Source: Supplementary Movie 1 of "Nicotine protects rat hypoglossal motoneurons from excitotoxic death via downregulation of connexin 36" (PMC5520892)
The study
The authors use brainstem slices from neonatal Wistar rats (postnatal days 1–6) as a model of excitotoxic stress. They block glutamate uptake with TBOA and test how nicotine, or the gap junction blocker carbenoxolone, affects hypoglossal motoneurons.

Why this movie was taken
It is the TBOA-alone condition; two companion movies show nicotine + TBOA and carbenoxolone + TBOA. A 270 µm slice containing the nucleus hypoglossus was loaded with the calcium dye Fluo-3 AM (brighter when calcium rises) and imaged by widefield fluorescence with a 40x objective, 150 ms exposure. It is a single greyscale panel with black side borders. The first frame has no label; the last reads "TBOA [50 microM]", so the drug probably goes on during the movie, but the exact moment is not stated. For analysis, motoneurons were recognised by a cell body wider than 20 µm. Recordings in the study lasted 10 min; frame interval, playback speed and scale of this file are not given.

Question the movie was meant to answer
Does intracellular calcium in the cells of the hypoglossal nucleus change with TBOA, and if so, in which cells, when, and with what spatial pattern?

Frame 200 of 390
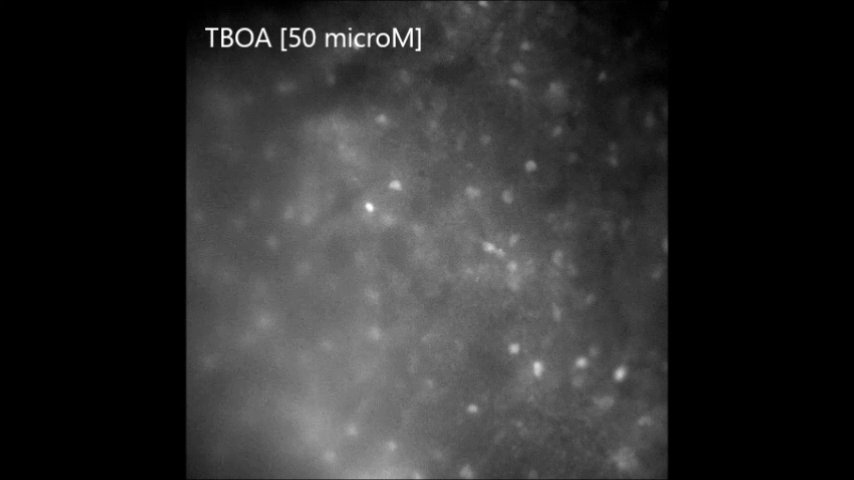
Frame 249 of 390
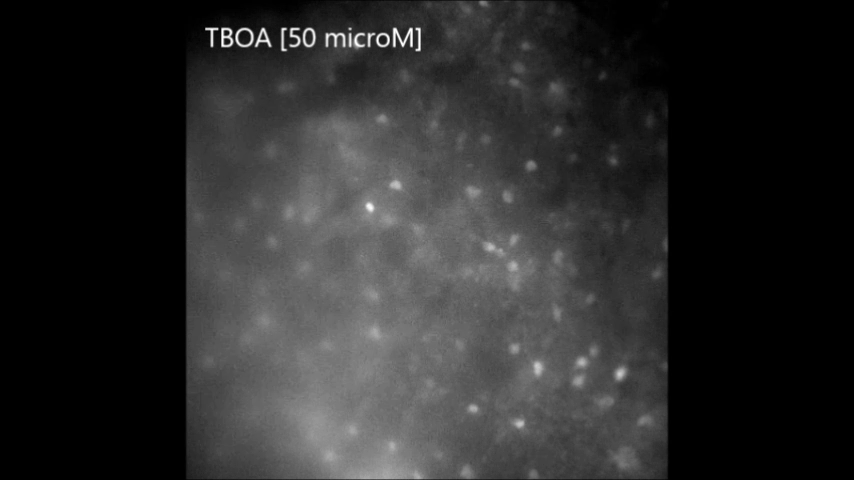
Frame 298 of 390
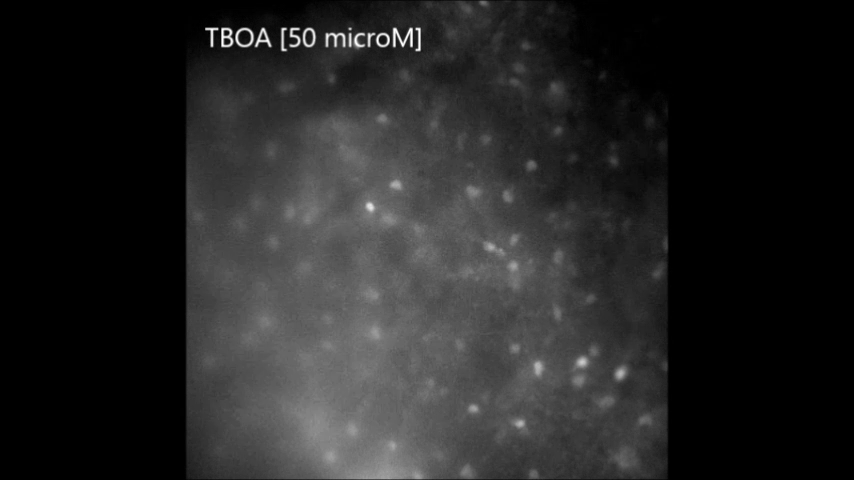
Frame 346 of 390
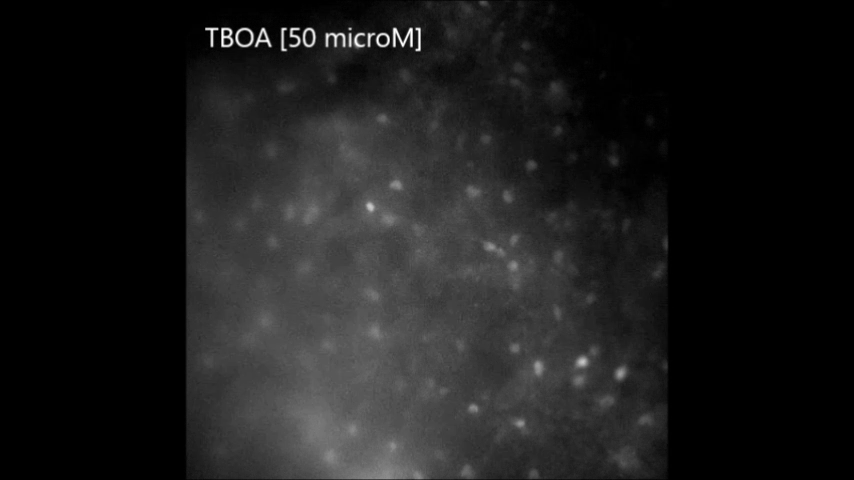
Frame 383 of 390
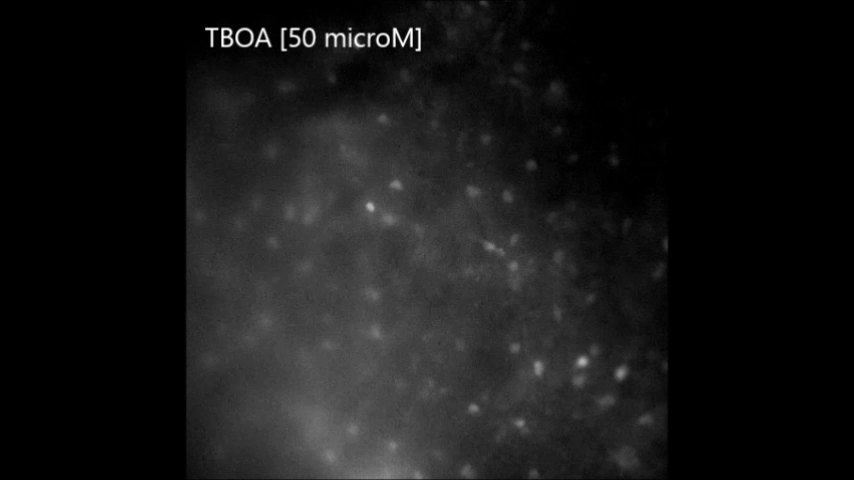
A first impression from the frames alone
Early rises recover, whereas surge rises mostly persist. Seen: the early active somata return to or near baseline, but by my earlier measurement 27 of 32 surge cells keep more than half of their rise around frames 330 to 355 after allowing for shared dimming. Known: sustained calcium elevation follows when entry or release matches or exceeds clearance. Inference: the tissue may shift from recoverable transients to a maintained load, possibly the step between signalling and toxicity, and it occurs in small cells. Selective fading of the haze could exaggerate the persistence.

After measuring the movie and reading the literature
Calcium stays partly raised after bursts
After glutamate uptake is blocked, 30 of 31 late-starting cells end the film brighter relative to matched silent neighbours, but early-starting cells do so too (7 of 8), so a change from recovering to lasting calcium rises is not shown, and the paper already plots the same trace shape.

Blocking glutamate uptake leaves glutamate around neurons, so calcium could rise in recoverable bursts or as a standing load. The first reader saw a change from one to the other. The tests that would settle this (ratiometric dye, washout, antagonists, death marker) cannot be run on this film, and the comparison that can be run, early against late cells, does not support a change: 7 of 8 early cells also end raised against matched silent neighbours, and no early-late comparison is significant.

The film dims strongly, and its dark areas clip to zero, so 'persistence' depends on the correction. Of 34 cells first active at frames 170-260, the number keeping over half their rise at frames 330-355 is 1 by raw brightness, 10 by local contrast, 26 scaled to silent somata and 31 scaled to textured non-responders. After correction 40 of 88 silent somata also pass this criterion, so it is weak alone.

A real part remains. Without dimming correction, 30 of 31 surge cells end above silent neighbours of similar contrast, and 19 of 34 lie beyond the silent 95th percentile. Spot width does not change after frame 130, which speaks against focus. These are cells of one slice, chosen because they rose.

Within cells, the first transient fell below half within 30 frames in 30 of 34. The level was later higher again in 14 of those 30 uncorrected, or 24 of 27 with soma correction; later spikes overlap this pedestal. In the nicotine film 9 of 9 comparable cells are raised over neighbours, though 0 of 9 leave the silent range; with carbenoxolone 2 of 5 are raised. One slice each cannot establish a drug effect.

The source paper already plots this shape. Fig. 2a shows two TBOA cells with spikes and a slowly falling tail; Fig. 1a shows a plateau that returns to baseline. The Fig. 2a traces, roughly digitised, match two cells of this movie at one frame per second. The text counts only events under 20 s and, as far as read, does not discuss the tail. Its Fig. 8 already draws calcium build-up leading to death.

Tonic drive under TBOA is known elsewhere, as is late calcium deregulation in culture, while 300 s elevations occur in spontaneous oscillations. What is seen is a modest post-burst brightness excess; calcium, cause, cell type and toxicity are untested. I put a real elevation in around half of responders at about 70%, and a true early-to-late switch at about 8%.

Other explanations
1) Dimming and haze correction creates the persistence. For: 1/34 (raw), 10/34 (contrast), 31/34 (texture-corrected); silent somata also drift up under texture scaling (+2.3). Against: 30/31 exceed matched silent neighbours uncorrected. Explains much of the size; as sole cause about 20%.
2) Unequal follow-up and small numbers make the early/late contrast. For: early cells had 200-300 frames to decay, surge cells 75-180; uncorrected matched-lag retention alike (2/8 versus 12/34, p = 0.70); 7/8 early cells are also raised. Against: soma-referenced matched lag leans towards a difference (3/8 versus 26/34, p = 0.08). About 70% as the reason for the apparent contrast.
3) Focus or swelling brings cells into view. For: lateral drift and slow rises without abrupt onset (cells 2, 33). Against: abrupt onsets, stable width. About 10% as main cause.
4) Irreversible calcium deregulation before death. For: excitotoxic model, about 30% motoneuron loss at 4 h and raised AIF after TBOA, both in other samples. Against: no death marker in the film, most first transients recover (30/34), Fig. 1a shows a plateau returning to baseline. About 5%.
5) Astrocyte calcium. No cell marker in the film; not testable.

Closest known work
Nearest: PMC5520892 (source, opened): spikes plus plateau are plotted, probably from this recording, and calcium build-up is in the model; plateaus are not quantified. Left as new: only the counts of raised cells against silent neighbours.
PMC9313431 (opened): cultured cortical neurons lose calcium control after glutamate at cell-specific delays with mitochondrial depolarisation. Same: late, unsynchronised sustained calcium. Differs: glutamate in culture, tens of minutes to hours; recovery rare.
PMC8424869 (opened): TBOA in rat hippocampal slices raises somatic NMDA receptor opening for at least 30 min; a possible mechanism, no calcium imaging of this kind in the passages read.
PMC13279758 (opened): DL-TBOA evokes phasic slow inward and tonic currents in human cortical neurons; electrical, other tissue.
PMC6927941 (opened): spontaneous calcium elevations up to about 300 s in striatal neurons, as recurring oscillations, so a rise held for 100-200 s need not mean damage.
PMC6769071 (abstract only): sustained glutamate stimulation and delayed deregulation.

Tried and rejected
Generous peak detection (324-388 spots) mostly captured haze texture; replaced by abrupt-onset detection, compact-soma controls and matched neighbours. Retention counts in placebo cells (40/88 above half) are inflated by tiny denominators, but also show that the >50% criterion alone is weak evidence after correction. An earlier reading, that the pedestal is specific to TBOA alone, weakened when nicotine cells were matched to neighbours (9/9 raised). A first Fig. 2a match returned nothing; a narrower one worked. Searches for a TBOA hypoglossal calcium plateau found only the source; general searches gave no direct match.

